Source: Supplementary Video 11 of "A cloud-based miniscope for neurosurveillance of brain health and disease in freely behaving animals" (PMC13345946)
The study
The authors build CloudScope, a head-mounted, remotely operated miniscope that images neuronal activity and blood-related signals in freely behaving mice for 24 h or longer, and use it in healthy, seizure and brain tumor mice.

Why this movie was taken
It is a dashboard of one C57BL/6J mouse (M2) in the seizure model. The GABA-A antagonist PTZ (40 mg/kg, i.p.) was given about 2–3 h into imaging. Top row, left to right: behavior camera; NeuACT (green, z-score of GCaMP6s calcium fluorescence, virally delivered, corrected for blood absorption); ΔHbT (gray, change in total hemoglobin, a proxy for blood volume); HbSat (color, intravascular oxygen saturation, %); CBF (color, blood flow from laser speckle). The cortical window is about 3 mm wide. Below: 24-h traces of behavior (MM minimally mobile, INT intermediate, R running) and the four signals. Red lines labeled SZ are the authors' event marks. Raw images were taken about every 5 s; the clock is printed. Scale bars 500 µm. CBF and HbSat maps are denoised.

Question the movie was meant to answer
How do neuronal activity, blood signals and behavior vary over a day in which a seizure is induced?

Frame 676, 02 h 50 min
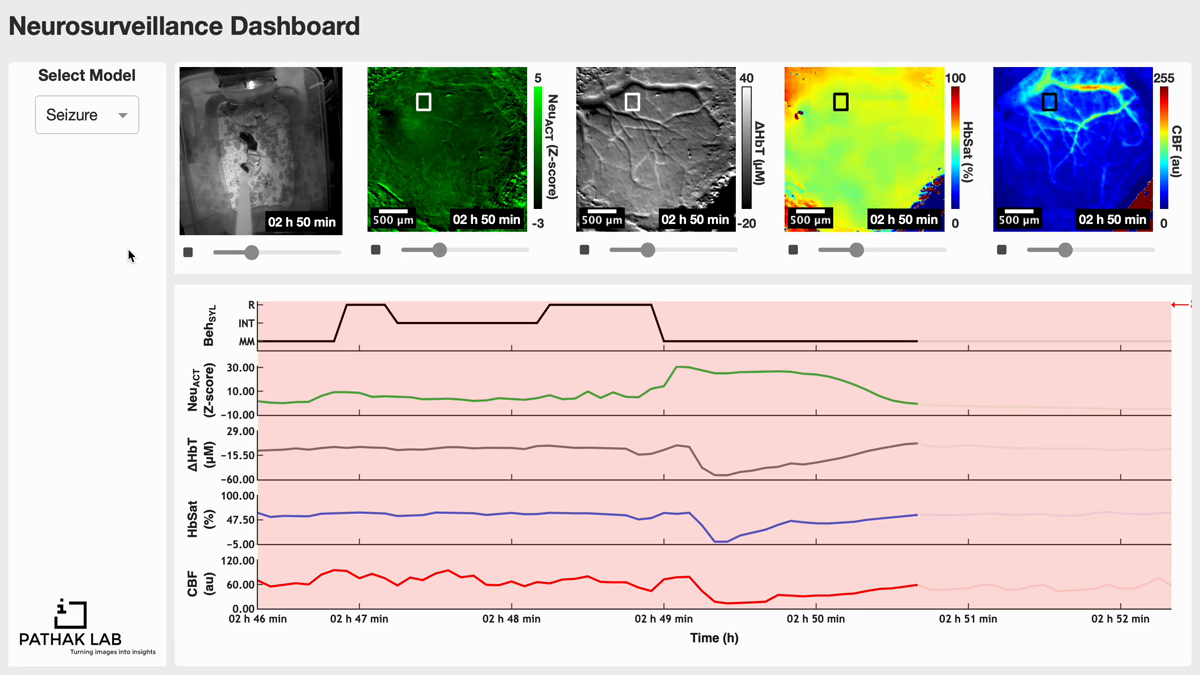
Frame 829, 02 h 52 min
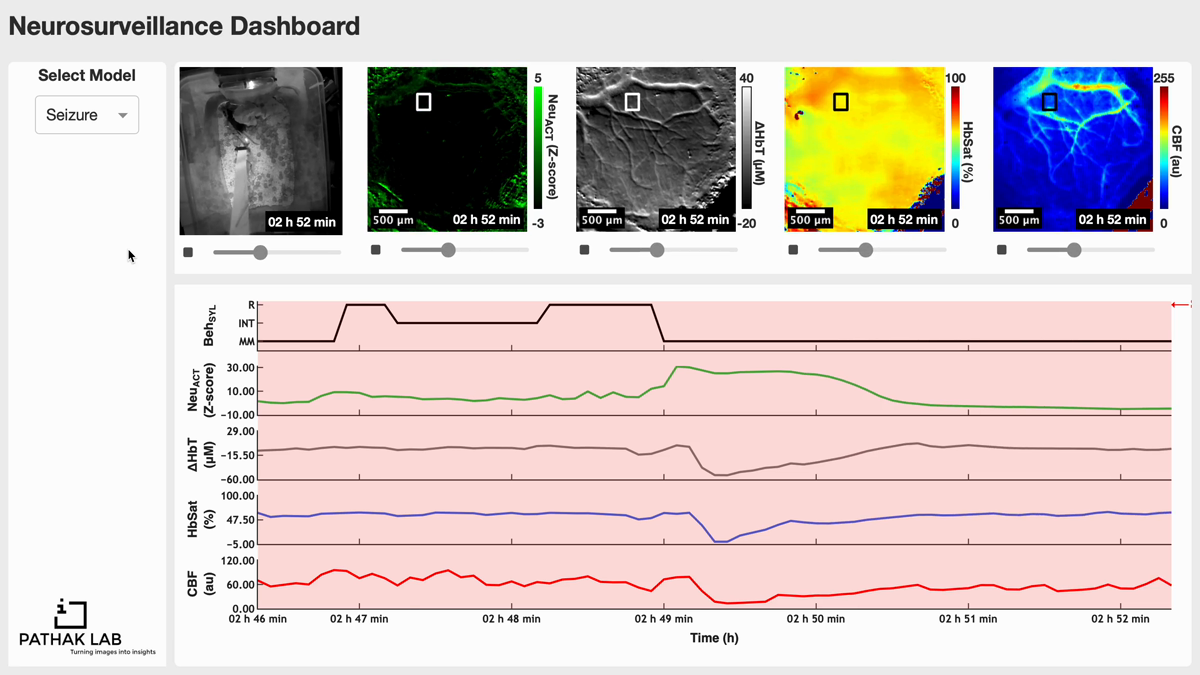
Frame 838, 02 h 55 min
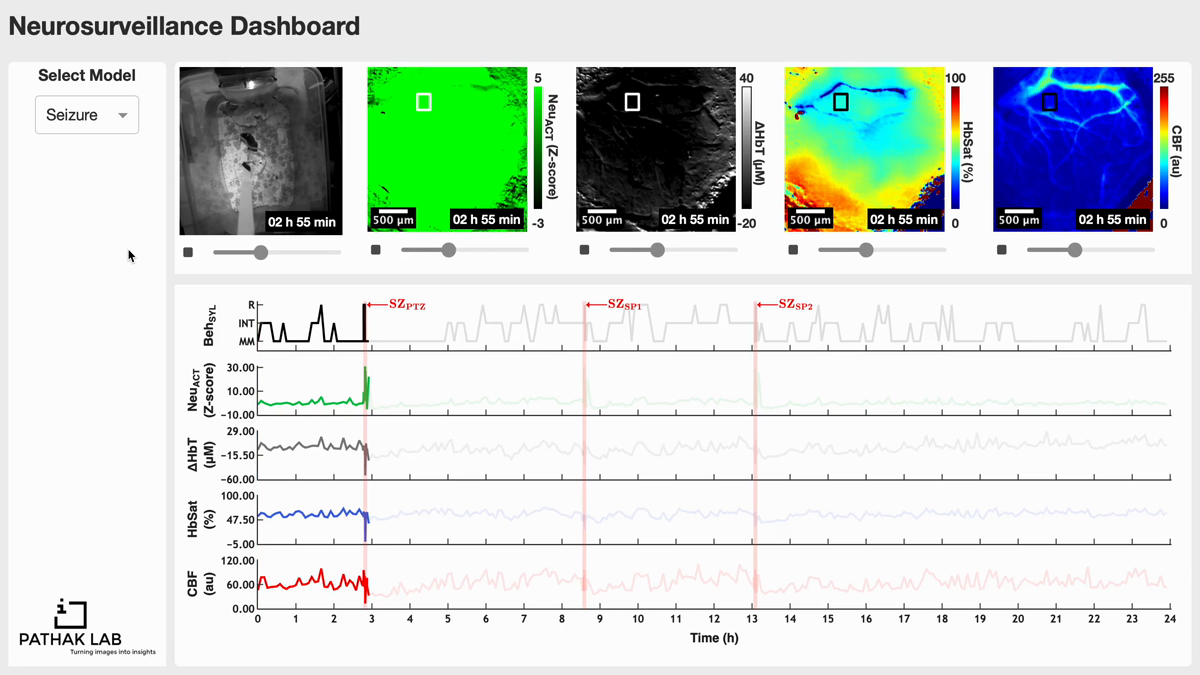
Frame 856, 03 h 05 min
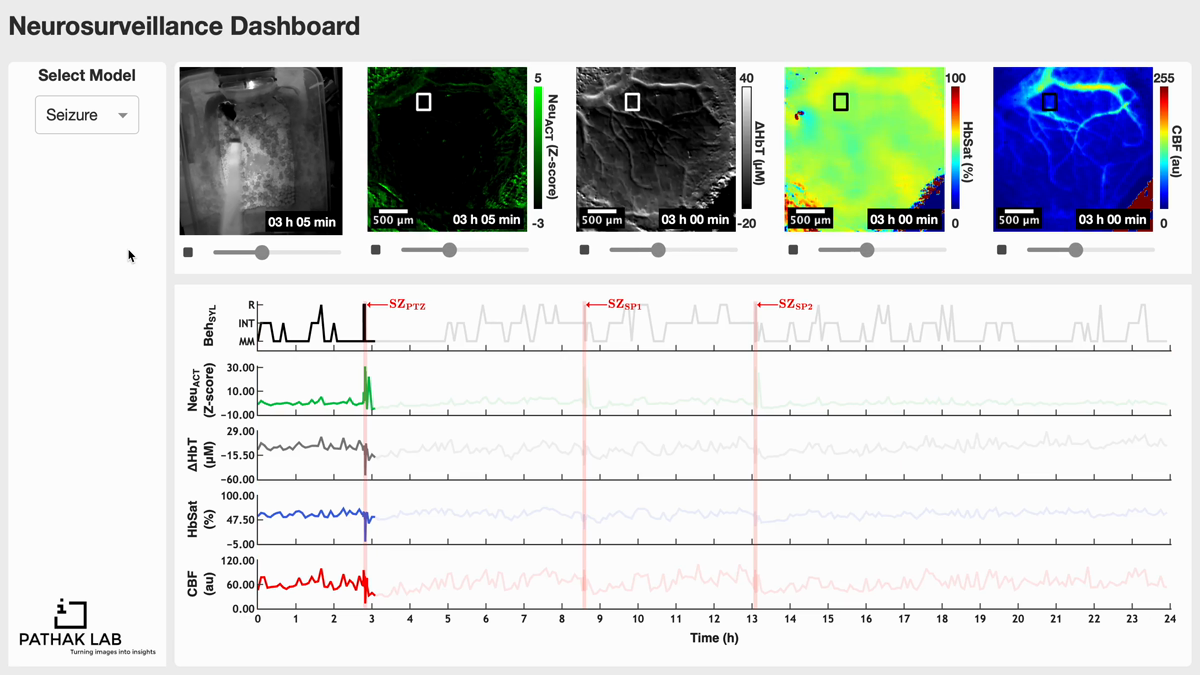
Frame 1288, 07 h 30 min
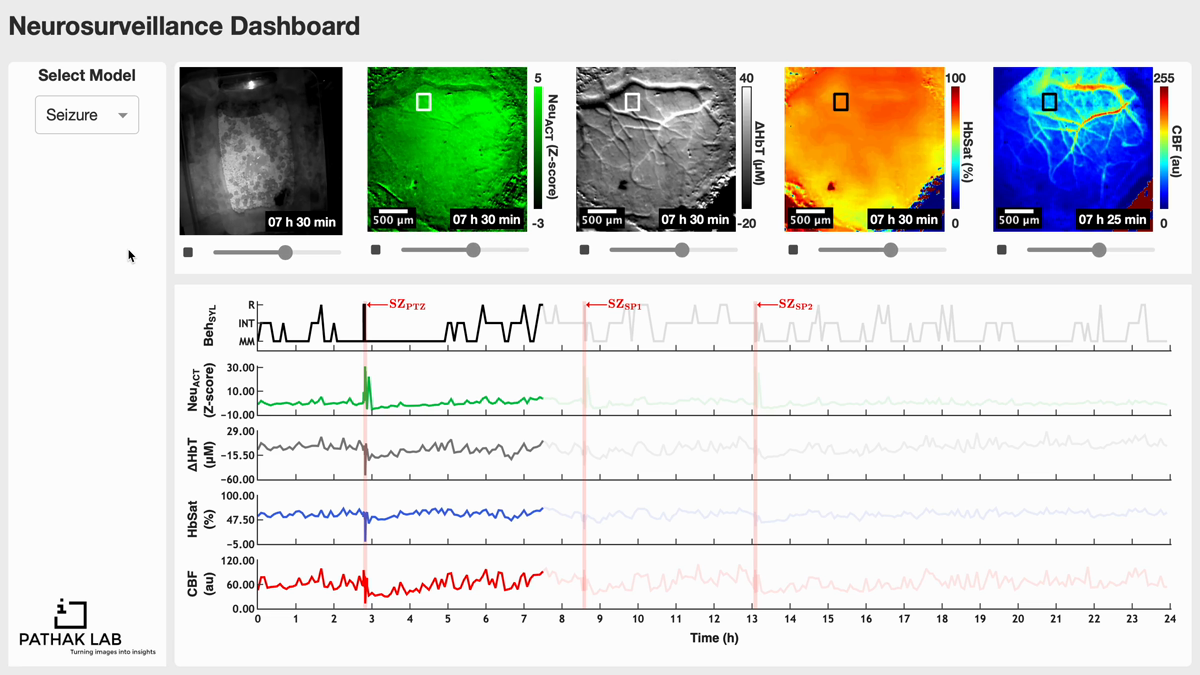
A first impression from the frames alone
A notch in calcium about 10 s after each peak, followed by a second plateau. Seen: mean NeuACT peaks near 30, falls, then rises or levels in all three events. The notch is deepest at SP1 (30 to about 22 to about 29) and shallow at SP2. My notes on the wider-scale maps say the SP1 dip is local to the box's side and ends as the front arrives. Inference: the first peak is the electrographic seizure. The notch may be a brief local collapse or inhibition ahead of a wave, and the plateau may be depolarization-related calcium load. If so, one apparent seizure in the mean trace is two events in sequence, and the fluorescence duration overstates seizure firing.

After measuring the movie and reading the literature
Seizure calcium briefly dims ahead of a front
In four of seven recorded mouse seizures (three of four mice), the calcium glow in part of the cortex dimmed for about 5–10 seconds and then brightened again, mainly in the part reached last by a sweeping drop in blood volume, which may mean that one apparent seizure signal hides two events.

A generalised seizure should light the imaged cortex and then let it fade. In this dashboard the calcium trace peaks, dips and climbs to a second plateau. Digitised, SP1 goes 30–22–28 z and SP2 30–26–29, with minima about 9.5 s after the peak; the PTZ event mainly steps down, 30–24.6–26. The notch is clear in two of three events.

What is missing comes first. There is no EEG or DC recording, no fast fluorescence and no uncorrected seizure fluorescence, so neither the nature of the wave nor a loss of firing is tested.

The dashboard maps clip at 5 z. Videos 9 and 10 use 0–35 z. There the notch exceeds 4 z in four of seven seizures, from three of four mice: over 39% of the window in M2-SP1, 32% in M2-SP2, 30% in M4-PTZ and 8% in M1-SP. It is absent, or below 3 z, in the PTZ seizures of M1, M2 and M3.

A front of blood-volume loss crosses the window in all seven. In the four notched seizures the dip is deepest where the front arrives last (rho 0.61–0.88). At −10 s in SP1, calcium along the travel axis falls from 1.10 to 0.45 of its later level. The second rise tracks the local HbT fall in three of four; M4 goes the other way. M3 shows no calcium–front relation.

Could the hemoglobin correction make this? In SP1, where HbT was steady, calcium still fell 9.2 z. The same control had no usable blocks in SP2, one in M4, and showed no dip in 14 blocks of M1-SP. Sampling is the strongest rival: each point is one 50–200 ms exposure about every 5 s, and the minimum is nearly simultaneous across affected pixels, as an inter-burst trough would be.

Best reading for these four: a seizure, then a spreading-depolarisation-like wave inside the same transient (about 60%). Against it, the front moves at about 8–12 mm/min and enters 7–14 s after onset, faster and earlier than published SD. The first reader's 'two events in sequence' is plausible; 'collapse or inhibition' is unsupported.

The paper prints the frames and blunted mean curves, but I found no mention of the dip or a spreading wave. A seizure followed by a slow calcium wave after PTZ is known. What remains new is the dim zone in last-reached cortex. Faster fluorescence with DC recording would decide.

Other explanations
1. ALIASED ICTAL BURSTING (about 40% as cause of the dip). Each FL point is one 50–200 ms exposure about every 5 s, linearly resampled, so the notch rests on one or two raw exposures. A lone exposure may catch a trough between clonic bursts in cortex the front has not reached, while cortex behind it is held high. For: the minimum is nearly simultaneous across notch pixels in SP1, SP2 and M1-SP. Against as a full account: strict spatial gradient along the front. It would still imply two tissue states but no collapse. Untested.

2. HEMOGLOBIN CORRECTION (about 12% as main cause). Against: in 121 SP1 blocks whose HbT changed <6 µM between −20 and −10 s, calcium fell a median 9.2 z; 87 blocks whose HbT dropped >20 µM changed +2.3 z. Pre-seizure slope is 0.01–0.15 z/µM and positive. For, or unresolved: in SP2 and M4 the notch pixels were already losing HbT while calcium fell (SP2 16 → 7 µM, M4 8.5 → −7 µM in pixels with dip >8 z), which has the sign of that slope. At the largest slope this gives about 1–2 z, far below the dip, and calcium then rises while HbT is still falling or stays low, the wrong sign (inference; slope measured at baseline may not hold at 30 z). FL and green are taken about 1 s apart, so moving-edge errors are possible.

3. MOTION, FOCUS, ILLUMINATION (about 5%). CBF-map shift ≤0.2 display px, but after the authors' registration and at 5-s samples. HbT from the green channel is nearly steady in SP1 notch pixels. A blue-LED fault would not respect the front.

4. LOW-SIGNAL PATCH. M2 and M3 have a fixed dim patch; it persists through the plateau and the notch lies around it.

5. DISPLAY SATURATION. Dashboard maps clip at 5 z; the 0–35 z videos hardly clip, though M1-SP is near its ceiling, so its notch area may be underestimated.

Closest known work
NEAREST, opened (passages): PMC10809036. Two-photon jYCaMP1s calcium plus EEG in an awake mouse after PTZ: a rapid ictal calcium wave is often followed, shortly after seizure cessation, by a much slower terminal spreading wave, purportedly cortical spreading depolarisation; both are detected in the mean neuropil trace. Same: PTZ, awake cortex, two calcium events in one population trace. Differs: there the second wave follows seizure cessation and EEG marks it; here the events overlap as a notch, over a mm-scale field with blood signals, and in three spontaneous seizures.

Opened (passages): PMC13607438. PTZ tonic-clonic seizures in freely behaving rats always induced SD within the first 20–40 s of ictal activity, by DC potential. Same: drug, order of latency. Differs: rats, electrical, no calcium or blood maps; our front enters earlier.

Abstracts only, not opened: PMC10445687 (seizure-SD complexes, Scn1a mice), PMC13360997 (dual role of SD in a focus), PMC13285254 (oxygen at the seizure-to-SD transition).

LEFT AS NEW: only the dim zone in cortex reached last by the blood-volume front, in 4 of 7 seizures. Eight searches (titles and abstracts of open papers only) did not find it.

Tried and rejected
Dashboard trace as window mean: a left-side block fits better. First digitisation clipped the calcium peaks, redone. Hemoglobin correction as main cause: rejected in SP1 with HbT-steady blocks; the same control could not be run in SP2 or M4 and showed no dip in M1-SP's 14 blocks. Motion: bounded only. Noise: dips elsewhere in the plateau are far smaller. A moving notch: not shown, mostly one sample, and reversed in M4. Universal notch: rejected, 3 of 7 lack it. Front delay after onset as the reason for presence or absence: delays overlap between seizures with and without a notch, so it does not explain it.

